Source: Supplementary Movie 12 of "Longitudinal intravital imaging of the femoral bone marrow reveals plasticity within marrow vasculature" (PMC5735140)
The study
The authors fix a small plate carrying a gradient refractive index (GRIN) lens to the right femur of living mice. Through it they image the same region of deep bone marrow repeatedly by two-photon microscopy, during healing and afterwards.

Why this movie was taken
It is cited as the latest imaging time point, day 115 after surgery, in the series on B-lineage cells in CD19:tdRFP mice. In these mice B-lineage cells, from the late pro-B stage on, express the red fluorescent protein tdRFP; vessels were labelled with intravenously injected quantum dots (Qdots). In related movies vessels/Qdots are red and B cells green. This movie's own legend was not available: its frames show red and faint blue, so the colour assignment is unsure (blue is bone/collagen second harmonic signal in the calvarial and tibial movies). Single panel with a roughly circular imaged area. The clock runs from 0:00 to 9:30, read as min:s, over 20 frames, consistent with the stated 30 s interval. The lengths of the scale bar and grid are not stated.

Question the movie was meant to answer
What can be seen in the femoral marrow this long after implantation, and what, if anything, moves or changes during the recording?

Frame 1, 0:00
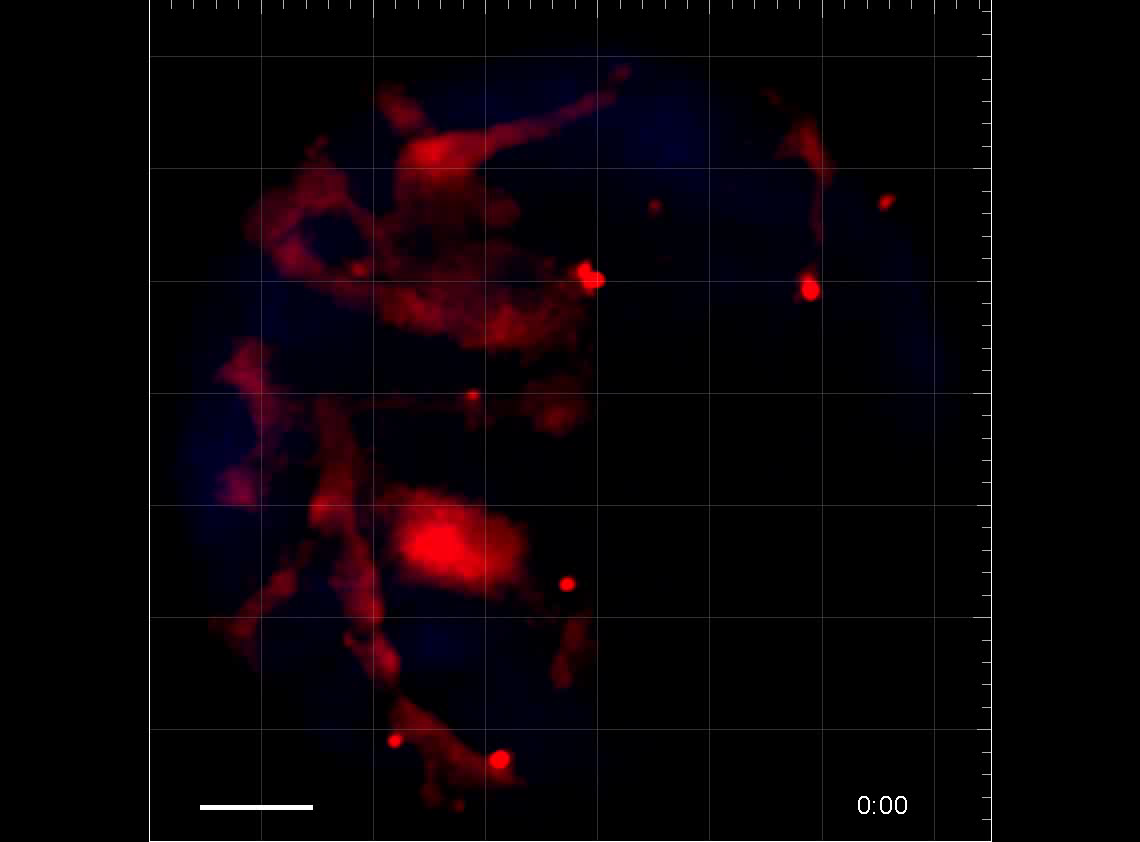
The femoral marrow 115 days after implantation still carries a perfused vascular bed. The strongest signal forms branching, tapering tubes and broader patches, the shape expected of plasma filled with injected Qdots rather than of single cells. One vessel appears to loop around an unlabelled island of tissue, and wider, diffuse stretches are probably sinusoids, the thin-walled venous channels that drain marrow and through which blood cells enter and leave. The brightest broad body could be a dilated sinusoid or a local pool of label.

In marrow generally, B-lineage cells develop in the parenchyma between these vessels, supported by stromal cells, and mature toward exit through the sinusoids. Here a few compact, bright, rounded bodies lie on or near vessels. They may be tdRFP-positive B-lineage cells, but the channel assignment is unsure, and phagocytes that have swallowed Qdots would look similar. The faint, diffuse signal at the periphery is probably second harmonic from bone or collagen.

Vessels are concentrated in one half of the window; the other half is nearly empty, either poorly perfused or beyond good optical reach. A single frame cannot show flow or migration, so the recording will test whether vessels hold their shape and whether the compact bodies move.

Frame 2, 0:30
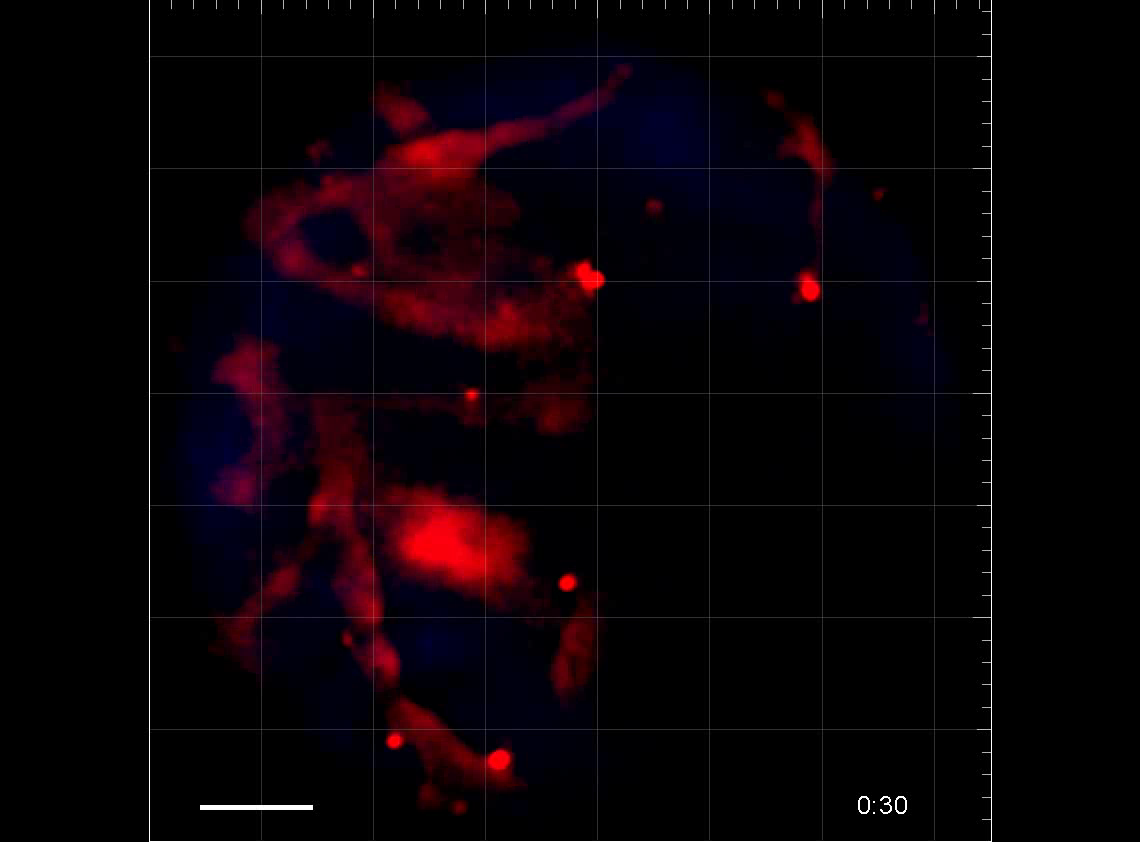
The vascular bed keeps its layout over these 30 seconds, as expected of established vessels, which do not remodel this fast, but it carries more label almost throughout: the summed signal rises by about 12%, with four times as much of the bed gaining as losing. Labelled plasma now bridges from the loop to the bright vessel above, and a short segment beside the lower compact body looks longer and fuller. Because gains dominate, a slightly better-placed optical section or fuller mixing of Qdots into the plasma could each explain them; the outlines do not slide sideways, so lateral tissue movement is not the cause.

Most compact bodies, including the paired one at the vessel margin, hold position, so they are not being carried by blood. They could be resident or adherent B-lineage cells, or phagocytes holding Qdots. One small body near the outer edge has dimmed and sits slightly displaced; it may be a cell moving out of focus, but two frames cannot separate that from tissue motion.

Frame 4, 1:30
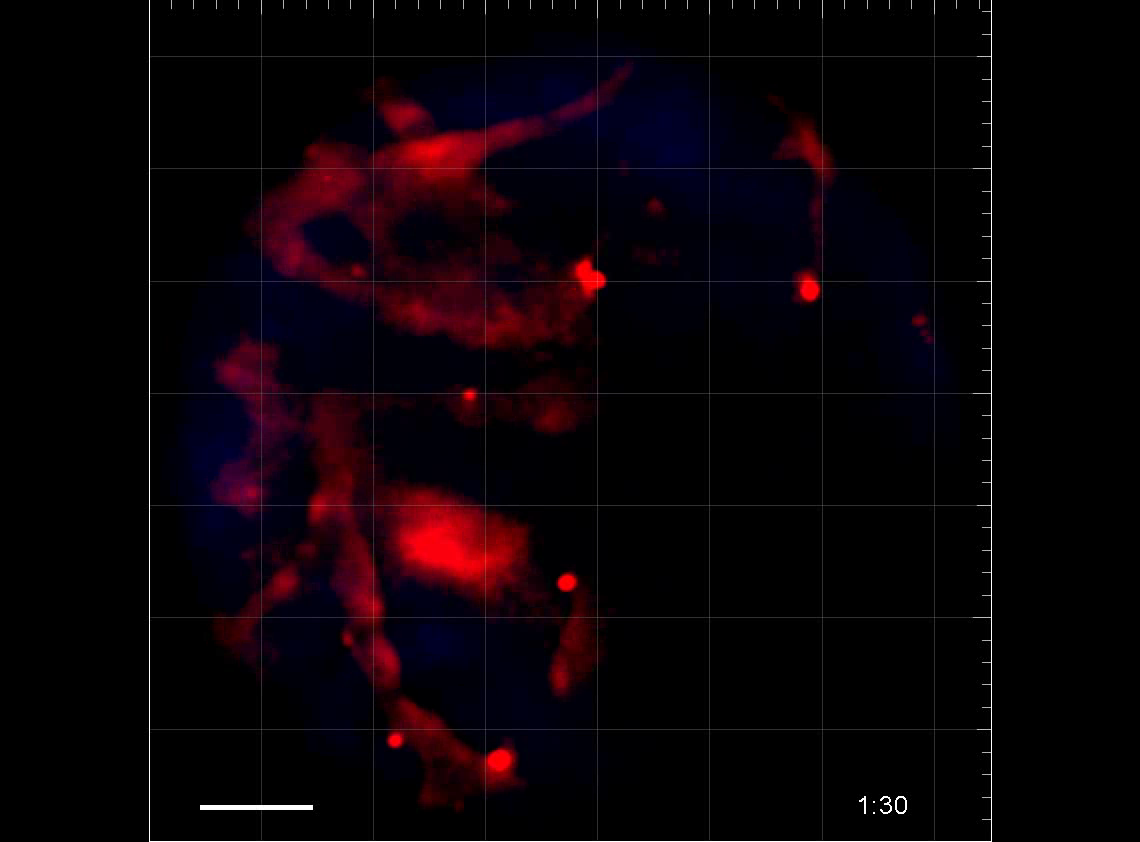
The vascular bed keeps its architecture, but the optical section through the looped sinusoid-like vessel changes steadily. A second unlabelled island beside the first is a faint gap at 0:30, clearer at 1:00 and larger at 1:30, as labelled haze beneath the bright vessel retreats. Over the same minute the loop's outer shoulder fills and joins a formerly separate patch. Simultaneous gains and losses, with no net change in total label, argue against Qdots simply clearing from blood. Slow drift of the marrow in depth is a likely cause, and its steady direction fits better than breathing or pulse. Unlabelled blood cells displacing plasma locally remain possible.

A small bright spot shows in the shoulder at 1:00 and is only faint by 1:30: a cell or Qdot deposit passing through or shifting in depth. The brightest compact bodies, including the pair at the vessel margin, stay put. The small isolated body between the upper and lower vessels has moved slightly, by about a quarter of its width, too little yet to call crawling. The faint body near the outer edge has vanished while small spots farther along that edge brightened, but nothing links them as one migrating cell.

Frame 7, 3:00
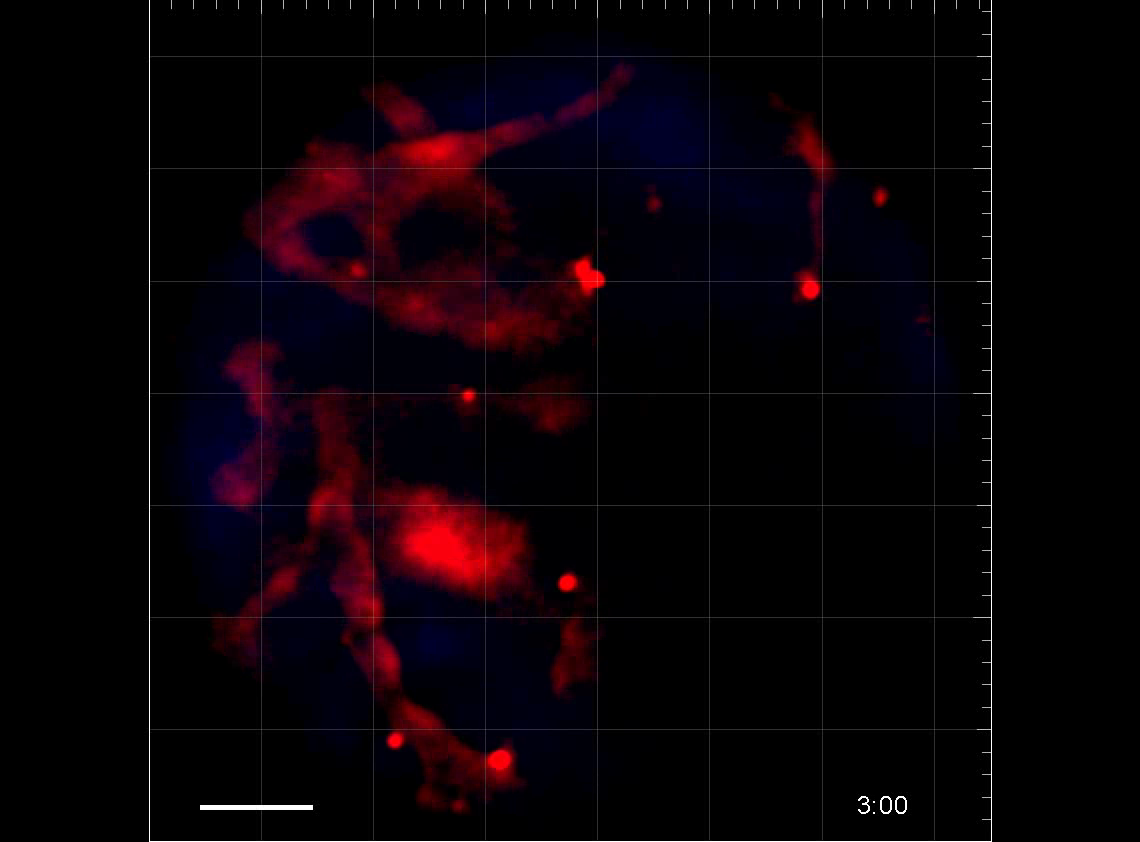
The sinusoid-like network still holds its architecture, and its second loop now comes into clearer view. Labelled plasma forms a continuous strand between the two unlabelled islands and curves, only faintly, around the far side of the second, which is largest and sharpest at 3:00. The islands may be columns of marrow tissue threaded by interconnecting sinusoids. Continued slow drift in depth explains this better than vessel growth, since the diffuse link beneath the lower compact body thins as well.

A compact body is back beyond the thin vessel by 2:00 and stays through 3:00. It lies within about half its own width of the body that faded there after 0:00, so one lodged object leaving and re-entering the imaged depth is simpler than a new cell arriving. The spots farther along that edge fade while it persists, so they are not its source.

The isolated body between the upper and lower vessels keeps edging the same way, now over a third of its starting width, and a faint small companion appears beside it at 2:00. The vessel-margin pair and the other bright bodies remain stationary, which makes circulating cells unlikely.

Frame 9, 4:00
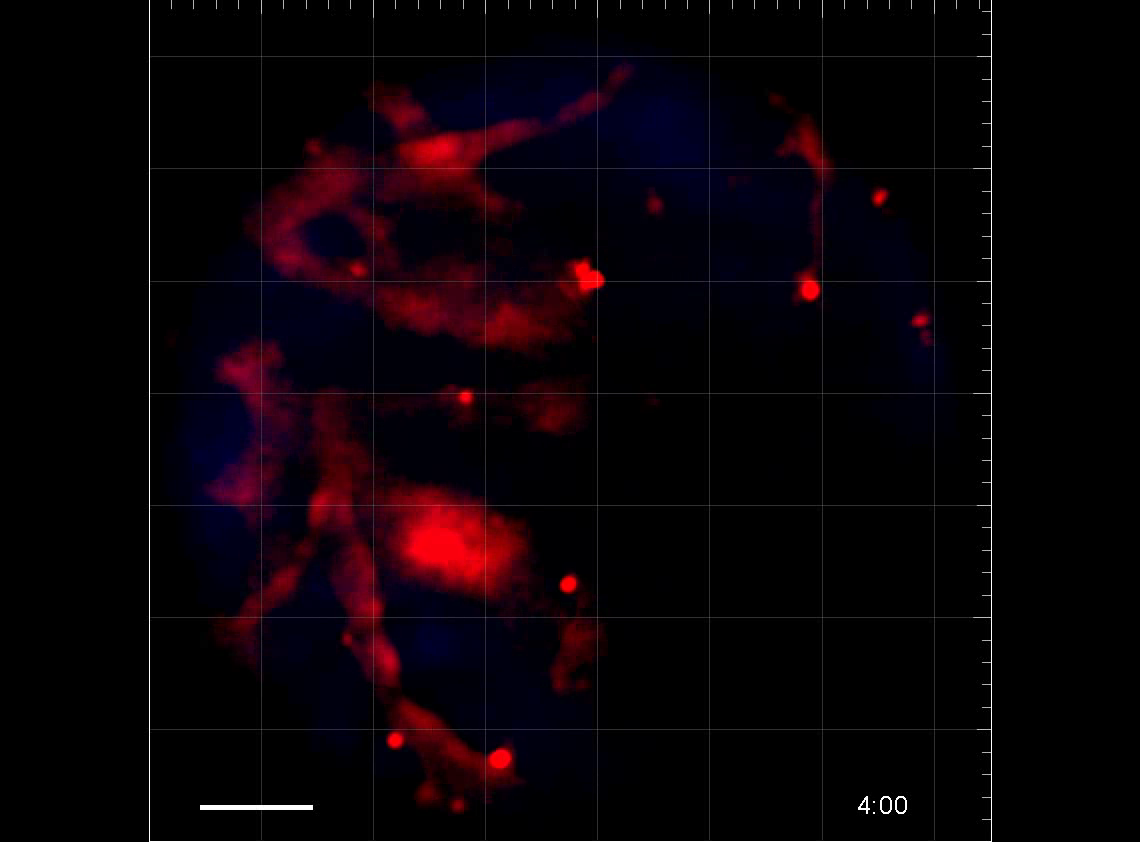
The sinusoid-like network keeps its main branches, but the second loop no longer closes in this optical section. Its far side, faint already, shows a gap by 4:00, with the upper arm ending in a blunt tip, while the strand between the islands narrows but persists. A vessel is unlikely to be dismantled in a minute, so the marrow has probably shifted further in depth. The second island is therefore encircled only at certain depths, which makes my description of it as a tissue column less secure. Along the outer edge, plasma bridges two patches more fully, a gain alongside a loss. The upper thin vessel begins to thin near its middle at 3:30, a first local weakening.

The spots that had faded along the sparsely labelled edge return at nearly the same place. That fits lodged cells or Qdot deposits moving in and out of view. The body beyond the thin vessel and the vessel-margin pair hold position. The isolated body between the upper and lower vessels does not: it has shifted by about two-thirds of its starting width in one steady direction, with its faint companion, so slow crawling is now possible.

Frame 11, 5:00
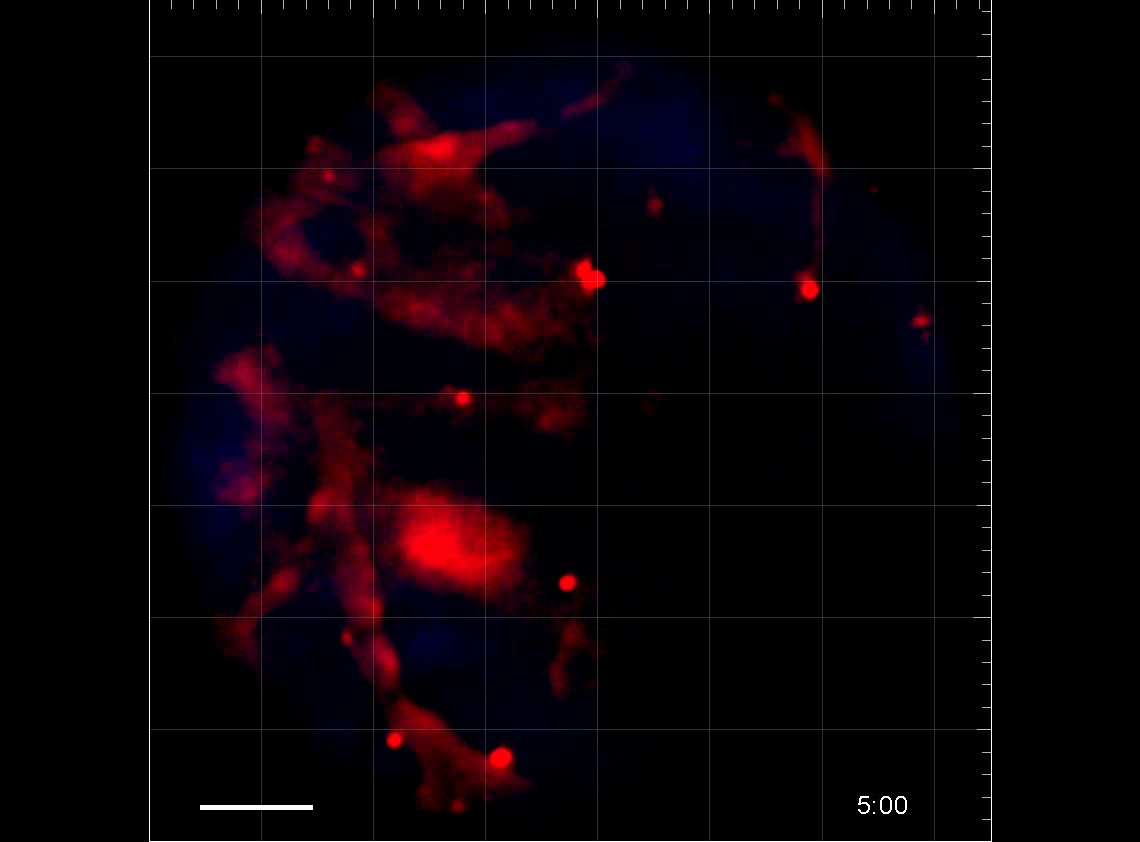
The upper thin vessel is losing continuity: its middle, already thin at 3:30, carries very little label by 5:00 while the stretches on either side stay bright. A local tilt of the vessel out of the imaged depth, or something lodged in a narrow lumen and excluding plasma, could each do this.

The compact body beyond the thin vessel fades sharply by 4:30 and leaves only a faint, slightly displaced trace by 5:00, while the body at the end of that vessel barely changes and the spots farther along the edge stay bright. General loss of focus along this edge is therefore unlikely. At 0:30 the body faded toward the same side, so a lodged object leaving the imaged depth fits at least as well as a cell crawling out. 

Elsewhere the vascular bed keeps its layout; the outer-edge patches shrink and the lowest vessel broadens. As the loop's upper shoulder thins, a small bright spot shows there at 5:00, where one lay at 1:00, so it is more likely the same lodged object than a newcomer. The vessel-margin pair stays fixed, whereas the isolated body has now moved nearly its own starting width, and looks larger and brighter.

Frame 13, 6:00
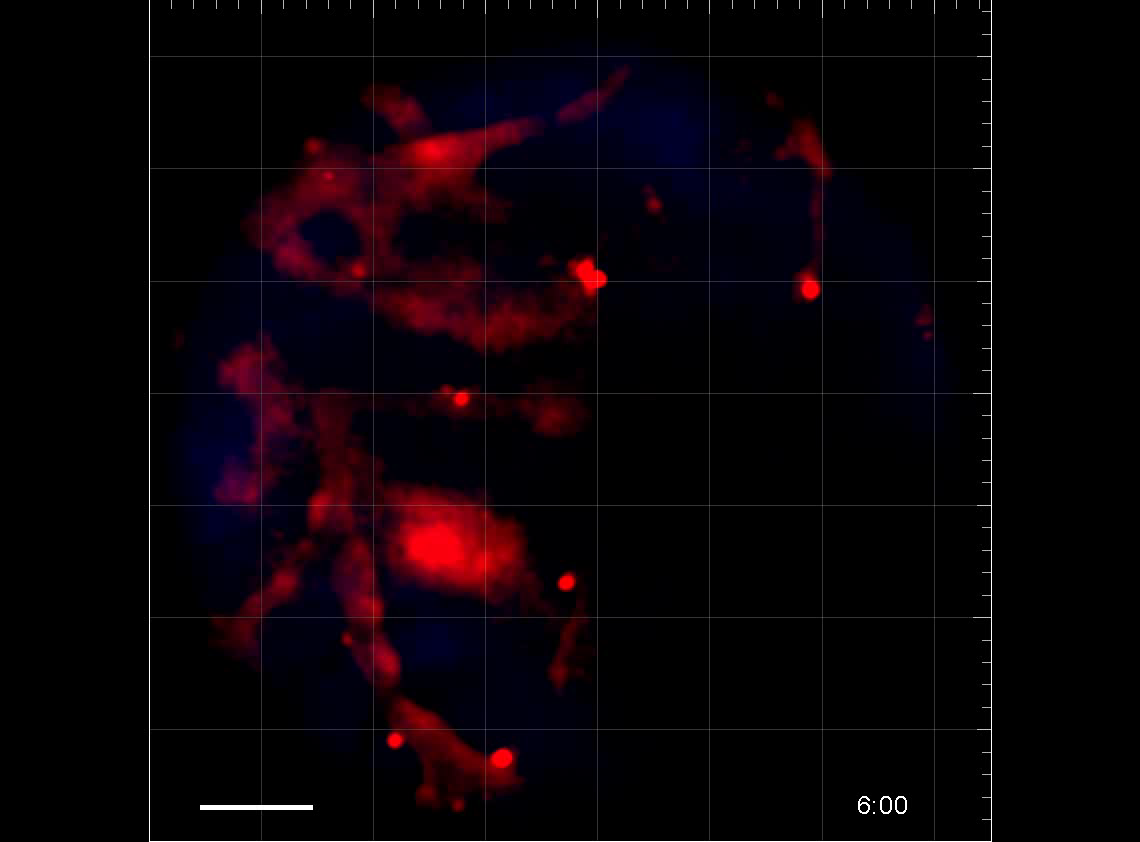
The looped sinusoid refills with labelled plasma where it had thinned, so its channel stayed patent and the vessel was not retracting. The upper shoulder is still thin at 5:30, but by 6:00 it is broad and joined to the bright vessel above, and the strand between the two islands thickens. The second island stays open on its far side. The outer-edge patches reconnect, while the segment below the lower compact body narrows again. The upper thin vessel, in contrast, is fully interrupted at 5:30 and stays so at 6:00. Some changes thus reverse while another accumulates, so drift in depth alone need not explain everything; blood cells displacing plasma could contribute.

The shoulder spot dims at 5:30 and reappears at the same place in the fuller vessel. Thinning plasma therefore did not simply unmask it; it is probably a lodged cell or Qdot deposit. The trace of the body beyond the thin vessel is gone, and the edge spots fade. The isolated body has moved about its own starting width in one direction, and its companion, now distinct, keeps the same spacing, so the two travel together. The vessel-margin pair stays fixed.

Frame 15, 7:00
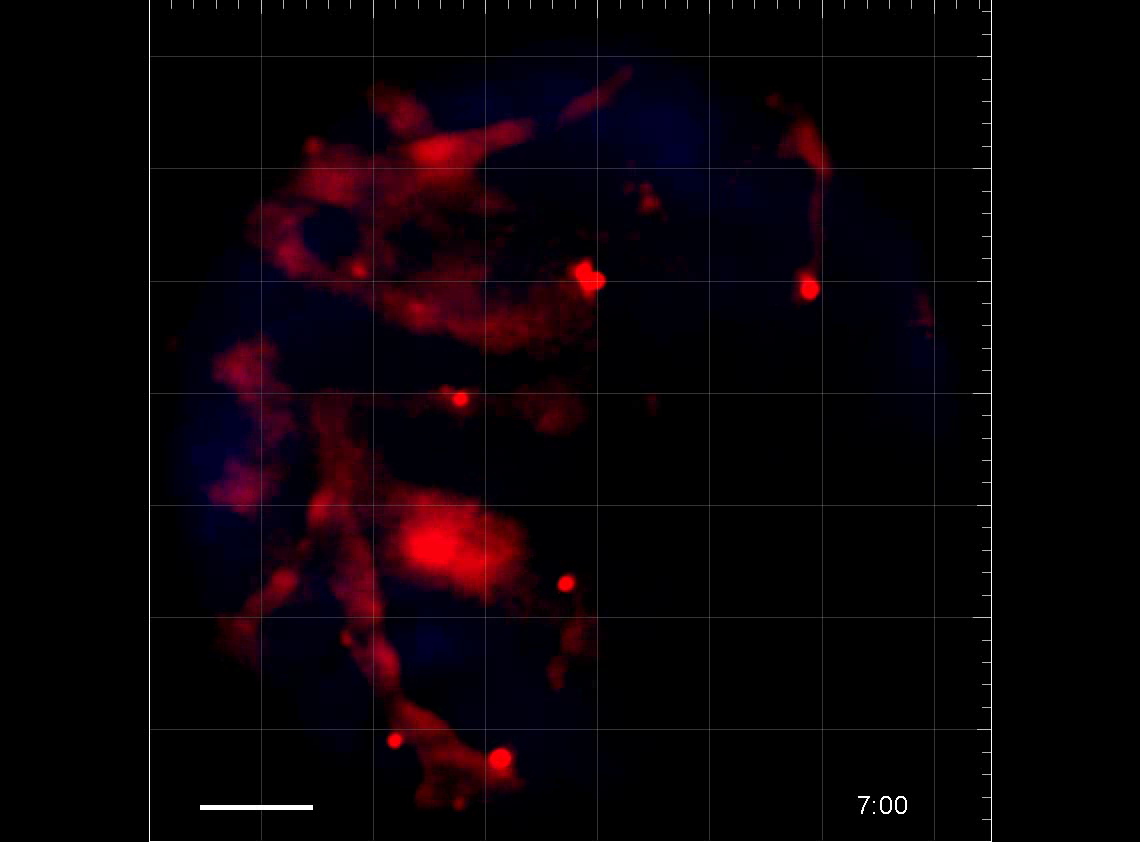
The marrow's established sinusoids keep their course while the labelled plasma seen within them continues to shift. The second unlabelled island is still open at 6:30 and clearly smaller by 7:00. On the first loop, the shoulder brightens but a narrow gap now separates it from the outer arm. The bridge between the outer-edge patches thins again, and the segment below the lower compact body broadens slightly, then splits. The upper thin vessel stays interrupted. Such local gains and losses fit marrow shifting in depth, with passing blood cells excluding Qdots as a possible contributor.

The shoulder spot is absent at 6:30 and 7:00 although plasma there is brighter; having shown at one place at 1:00, 5:00 and 6:00, it has more likely slipped out of the imaged depth than left. Faint specks gather beside the small body between the upper vessels, with no traceable path. A dim spot in the sparsely labelled half brightens, but it had been visible faintly from 3:30 to 5:30, so it is not new.

The vessel-margin pair and the lower bright bodies stay fixed. The isolated body does not: it and its companion continue their slow, joint displacement, now slightly more than the body's starting width.

